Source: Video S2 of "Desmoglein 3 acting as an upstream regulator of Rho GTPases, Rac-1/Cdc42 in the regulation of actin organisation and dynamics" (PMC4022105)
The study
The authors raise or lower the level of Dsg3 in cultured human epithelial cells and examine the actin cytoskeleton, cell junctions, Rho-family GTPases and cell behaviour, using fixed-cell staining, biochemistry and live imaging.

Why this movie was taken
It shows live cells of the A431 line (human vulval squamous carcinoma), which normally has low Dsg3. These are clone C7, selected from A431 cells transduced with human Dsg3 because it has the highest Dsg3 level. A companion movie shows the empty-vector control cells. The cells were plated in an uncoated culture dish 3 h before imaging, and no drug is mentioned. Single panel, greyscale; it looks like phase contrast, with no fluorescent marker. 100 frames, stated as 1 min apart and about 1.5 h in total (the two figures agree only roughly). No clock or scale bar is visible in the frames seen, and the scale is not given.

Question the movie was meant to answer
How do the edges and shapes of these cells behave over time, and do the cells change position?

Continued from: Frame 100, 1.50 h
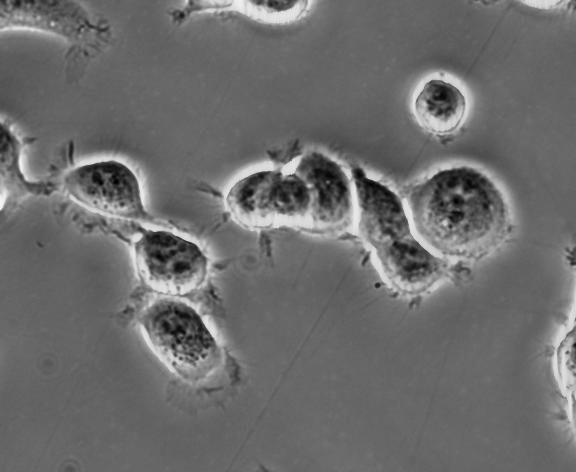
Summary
From about three hours after plating, these A431 clone C7 cells rebuild their edges continually without settling into lasting spreading. Ruffles, thin lamellae and spikes probably reflect Rac1-, Arp2/3- and formin-driven actin assembly. Myosin II contraction of the cortex probably opposes it and pulls tails and feet off weak, immature matrix adhesions, often within one to four minutes. Protrusions also join neighbours, and contraction then tests those links. The central cluster splits around 0.26 h and starts rejoining by 0.35 h. Its strand to the left-hand group fails near 0.41 h, and it divides along another line by 0.68 h. The angular and lower cells stay joined throughout, and from about 1.2 h they lie against the broad cell. The left-hand group has lost contacts by 0.74 and 1.27 h, then closes with the solitary cell into a chain by 1.44-1.50 h. Most bodies remain thick and the area covered by cells fluctuates without a lasting rise, so turnover exceeds net spreading. Molecular activities and desmosomes were not visible.

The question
The movie answers the descriptive question clearly. Edges are highly dynamic: cells extend, fold and withdraw ruffles and processes over minutes and often change which side protrudes. Shapes switch between round, teardrop, spindle and flattened (compare 0.00, 0.35, 0.68, 0.98 and 1.50 h). Cells do change position, mostly locally; the dish itself drifts slowly and that must be subtracted. The isolated cell travels about one body diameter by 0.26 h, then swings back and forth by up to about half a diameter or slightly more. The broad cell stays within a tenth of its diameter of its starting place; the gap beside it closes because the angular and lower cells come to it, the lower cell having moved about one and a half body diameters by 1.2 h. Speeds are uncertain without a scale.

The companion empty-vector field allows only a rough comparison. Those cells also ruffle, shift and make and lose thin links, but most stay rounder and thicker, with mostly shorter processes. One field of each, with different illumination, cannot establish that Dsg3 causes the difference.

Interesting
The angular and lower cells keep their junction while other contacts break. They may be daughters or share an older, mature junction. In the control field a rounded cell divides near 0.6 h and its daughters stay together to the end, so durable pairing need not require extra Dsg3. I am confident of their persistence, not its cause. Live desmoplakin and E-cadherin markers, lineage tracking and Dsg3 knockdown would test this.

Ruffling and travel are only loosely coupled. The broad cell ruffles repeatedly with almost no net displacement, while the much rounder isolated cell moves early behind a ruffle and then reverses more than once. Productive movement may require adhesions beneath a persistent front; the broad cell's larger footprint may also anchor it. I am moderately confident; paxillin imaging, traction microscopy and fibronectin-coated dishes would help.

The lower cell carries bright inclusions from the first frame. They start as two or more, become mainly one rounded body by about 0.7 h, and fade as the cell flattens after 1.2 h. The broad cell has smaller ones from the start. Ruffles can enclose fluid, so these might be macropinosomes that fused, but lipid droplets or other vacuoles are possible, and persistence beyond an hour makes fresh uptake less likely. My confidence is low, as no uptake was seen; control cells carry bright vacuoles too. Fluorescent dextran, a lipid dye and a macropinocytosis inhibitor could distinguish them.

